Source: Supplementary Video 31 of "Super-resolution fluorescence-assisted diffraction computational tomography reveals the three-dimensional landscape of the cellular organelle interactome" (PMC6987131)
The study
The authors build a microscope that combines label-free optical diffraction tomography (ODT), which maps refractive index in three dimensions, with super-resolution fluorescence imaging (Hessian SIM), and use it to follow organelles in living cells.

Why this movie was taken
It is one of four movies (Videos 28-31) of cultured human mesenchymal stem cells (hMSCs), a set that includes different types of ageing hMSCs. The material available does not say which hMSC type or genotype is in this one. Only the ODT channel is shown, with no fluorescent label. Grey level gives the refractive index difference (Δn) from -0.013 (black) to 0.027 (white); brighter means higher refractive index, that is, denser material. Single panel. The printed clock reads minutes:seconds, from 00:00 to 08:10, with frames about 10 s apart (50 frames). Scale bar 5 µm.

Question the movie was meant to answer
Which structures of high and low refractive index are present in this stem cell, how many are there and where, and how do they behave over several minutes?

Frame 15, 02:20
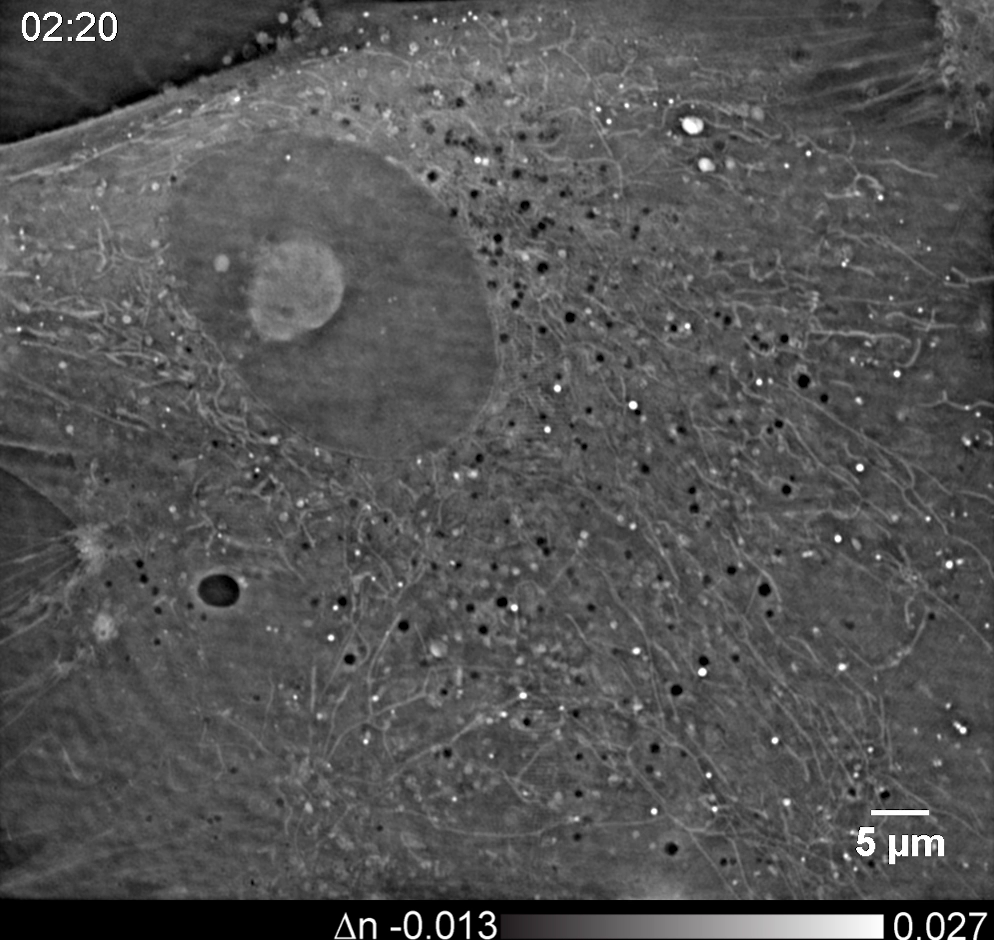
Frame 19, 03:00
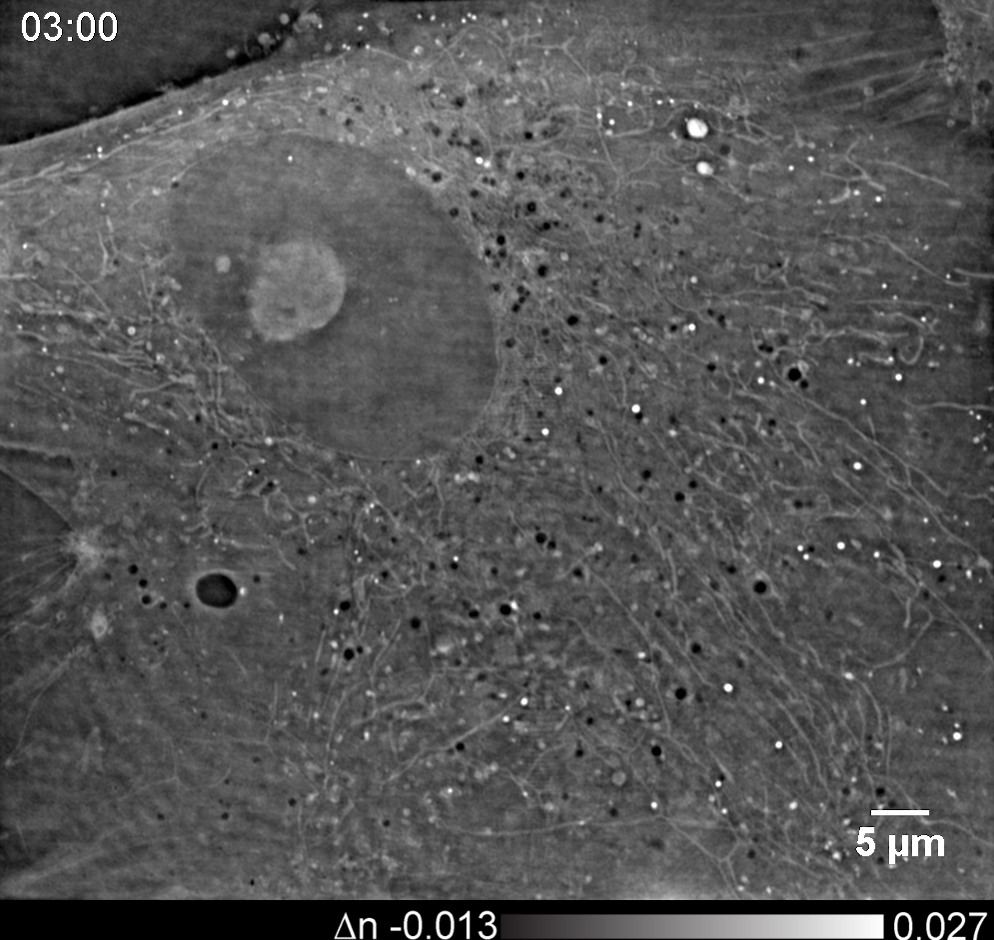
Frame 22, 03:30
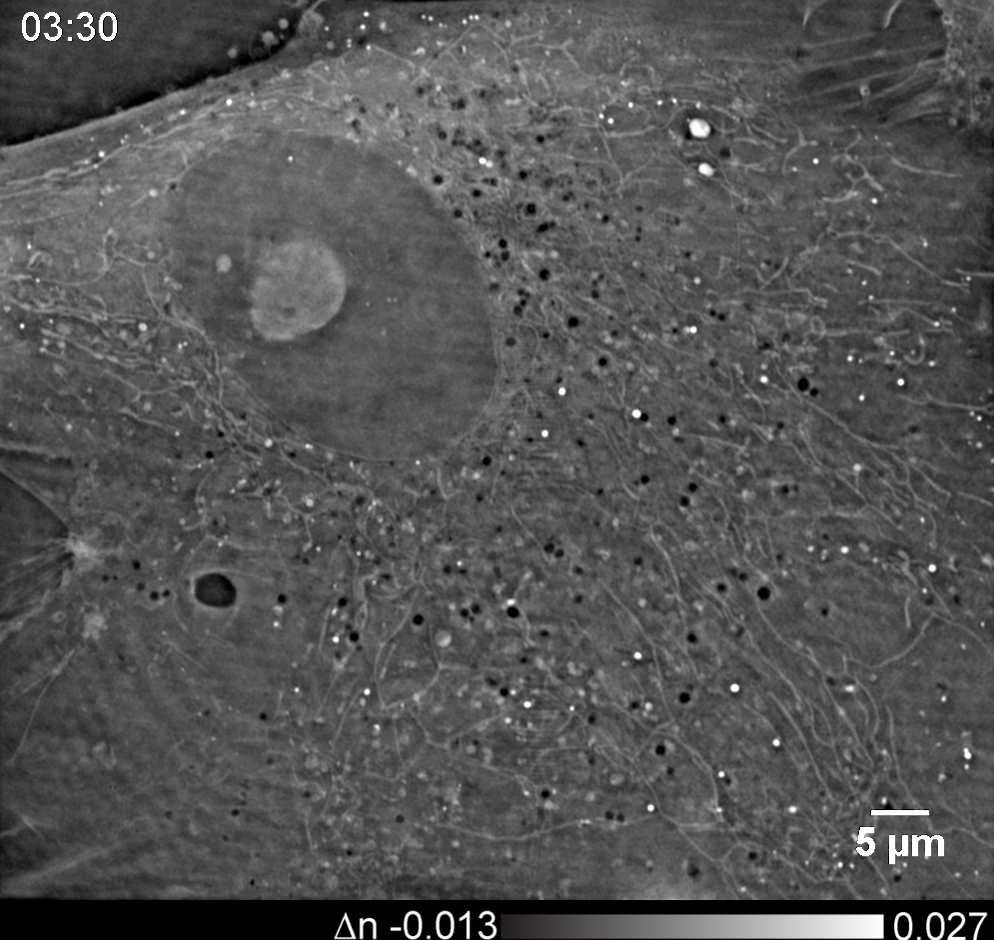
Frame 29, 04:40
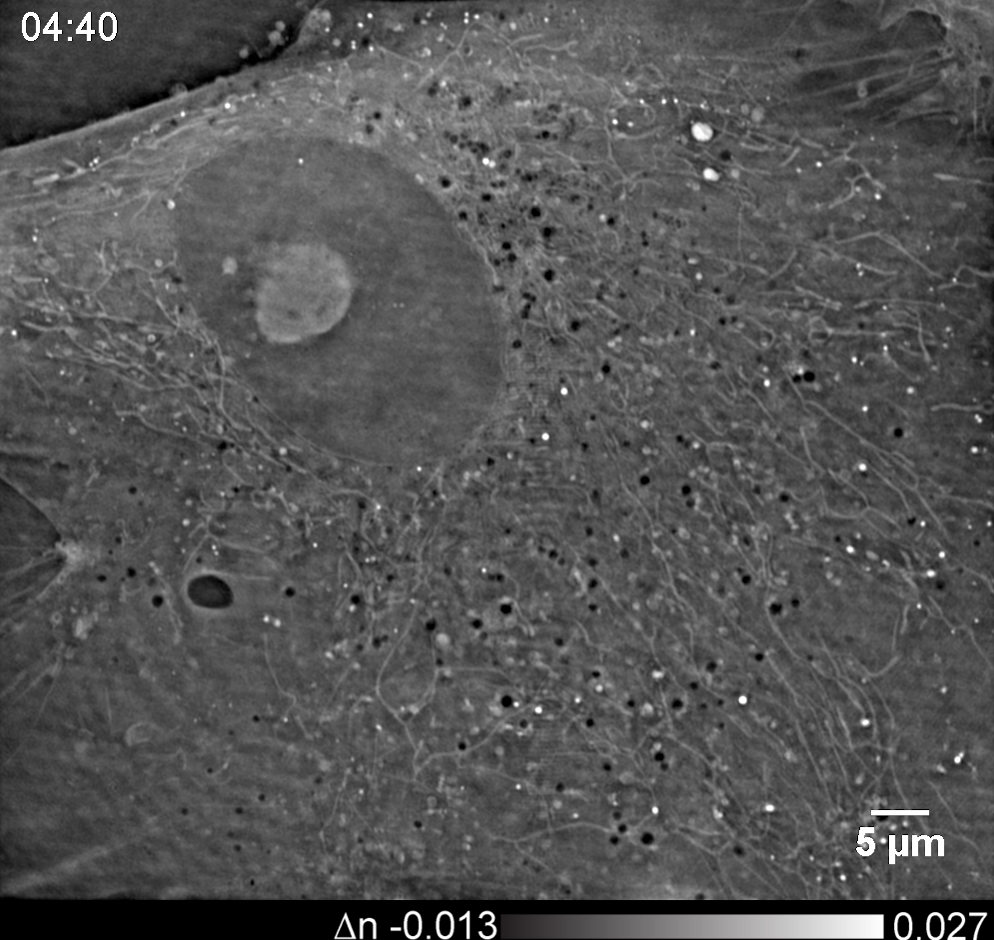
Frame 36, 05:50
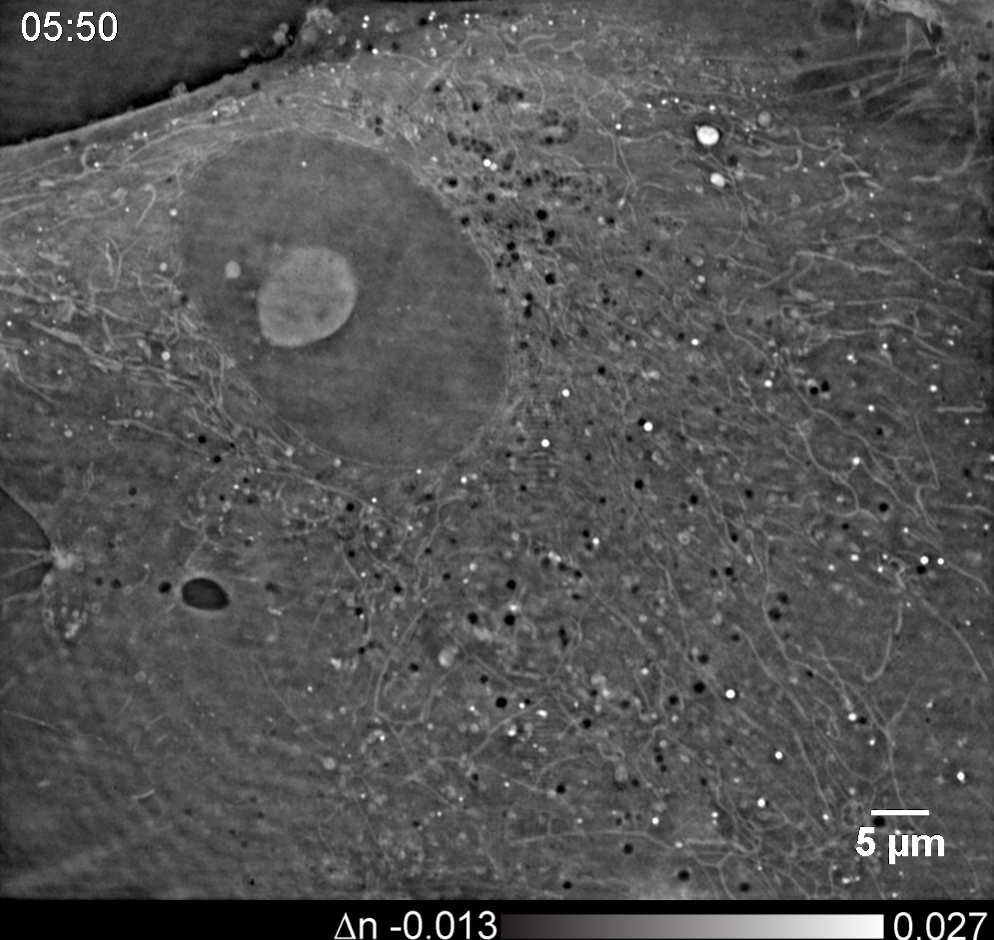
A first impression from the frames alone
A compact dense patch opens into a ring, then leaves a scatter of small bright-rimmed rings. At 00:00 to 02:20 a textured, high-index patch about 3 µm across sits below the notch. Around 02:40 to 03:10 it looks hollow, and from about 03:40 to 08:10 a loose group of small bodies with dense rims and paler centres lies there. These differ from the sharp, fully dark vacuoles elsewhere. The notes do not describe this sequence. A disassembling adhesion or podosome-like rosette, a dorsal ruffle closing into macropinosomes, or a lysosome/endosome cluster seen edge-on could each explain it (inference). If the rings are new endocytic bodies, this is a possible local source of vacuoles that the earlier notes did not find.

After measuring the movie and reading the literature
Dense edge patch shrinks amid small ringed bodies
In one stem cell lacking the WRN gene, a dense patch beside a closing notch in the cell edge shrinks, shows a single pore and then loses it within ten seconds, but most of the small ringed bodies seen nearby afterwards were already there, and none of those followed turned into the cell's dark vacuoles.

The cell is the WRN-/- stem cell of Figure S15d, whose still already shows two bright patches at a notch in the cell edge. The reported object is the lower one. What it does is partly as described: over three minutes its area falls from 7.2 to 3.0 µm², pits appear, and one pore persists to frame 21. Ten seconds later the pore is gone and the patch is granular, with no matching change in the whole image. By frames 35-45 about 8-10 small bodies, some of them rings about 0.7 µm across, lie around the site.

The claimed link between these stages does not hold. Of five bodies that could be followed back reliably from frame 36, three were already clearly outside the patch before it broke, two were at its margin, and none came from the pore. One ring was visible at the start, at the root of an edge fibre, and came free by about frame 17. Some nearer bodies may have been shed while the patch shrank; this is inference. The pore is not extreme by score compared with random bright spots, so its persistence is the main evidence for it.

The setting is informative. A dark gap beside the patch disappears and the notch area more than halves. The apex patch also shrinks, but its late pores, clear to the eye, score weakly. This is one complete case and one weak partial one, in one cell. Videos 28-30 show no such sequence; Video 30 has similar rings without a patch.

The likeliest reading, at about 40%, is ruffle-like membrane and cortex being taken apart at a closing edge, with small endocytic bodies formed at its border; one ruffle area is known to give several macropinosomes. Evidence against is substantial: ring lumens stay near cytosol grey for minutes, whereas the paper's own edge pinocytosis makes a dark vacuole (Fig. 5b), and the rings do not move inward. Migrasome-like vesicles (size match), a disassembling adhesion, and a section drifting through existing bodies all remain open. Field-wide focus is fairly stable, but the large vacuole's dark section shrinks, so local height change is possible.

The idea that the rings supply the vacuoles is not supported (0 of 2 followed). The paper reports none of the sequence. The full volume with actin, membrane and dextran labels would decide. Modest interest.

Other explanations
1. Migrasome-like or other extracellular vesicles at edge fibres, overrun by the closing edge (about 22%). For: size within 0.5-3 µm; one ring begins at a fibre root; rings predate the break-up; Video 30 has standing rings near an edge. Against: the notch closes rather than withdraws; rings shift with the lamella (about 9 nm/s) with no substrate mark to test this; no marker.
2. Section shift, or defocus making beads look like rings, within a pre-existing cluster (about 17%). For: single plane; poor axial resolution; bodies pre-exist; integrated signal falls; the big vacuole's dark section shrinks from 829 to 245 px. Against: no global change at frames 21-22; field-wide focus measures are fairly stable (63-79 dark bodies, detail score 7.18 to 6.86), although local height change is not excluded.
3. Adhesion or podosome-like actin structure disassembling (about 17%). For: dense, at a fibre focus; podosomes are 0.5-1 µm; most rings need not come from it. Against: edge-tethered ring; rosettes are 5-20 µm and last a median of 204 min.
4. Lysosome or endosome cluster dispersing (about 4%): the patch is continuous and textured before pits appear.
Rings as a source of dark vacuoles: not supported (0 of 2 rings followed for minutes).

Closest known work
Nearest: PMC8355319 (opened): labelled macrophage ruffles; one ruffle area often gives several macropinosomes. Same: several bodies around one patch. Differs: no closing notch; there the vesicles come from the ruffle, here that is not shown.
PMC6987131 itself, Fig. 5b (opened): label-free edge pinocytosis; differs in giving a single large dark vacuole.
PMC8590015 (opened): new macropinosomes in a dense actin coat which they shed before moving in; here rings do not move in.
PMC11103717 (opened): migrasomes, 0.5-3 µm, on retraction fibres; same size and fibre link, differs in withdrawing rear.
PMC5765046 (opened): podosome rosette fission; larger and slower.
PMC13559529 (opened): ODT review, no match for these terms.
Abstract only: PMC8185649 (hole sealing), PMC5358338 (membrane removal at protrusions).
Left as new: only the label-free sequence of one patch at one closing notch, with a pore lost in 10 s.

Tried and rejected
Ring scatter born from the big pore: rejected, 0 of 5 well-tracked bodies. Automatic ring counts: site count 13 falling to 0, no rise with the visible rings, textured cytoplasm scores 6-14, so ring number rests on the eye. Pore score against random bright spots: not exceptional; only persistence in one shrinking patch supports it. Second patch's pores: weak by the same score. Global focus jump at break-up: not found; one at frame 19. Repeated frames: none. Rings turning dark: not seen in the two followed. Video 28 notch with fibres: no conversion. Video 30 rim profiles: 1 of 4 picks was a compact ring. Left-ring track after about frame 40: weak match (0.67), not used.

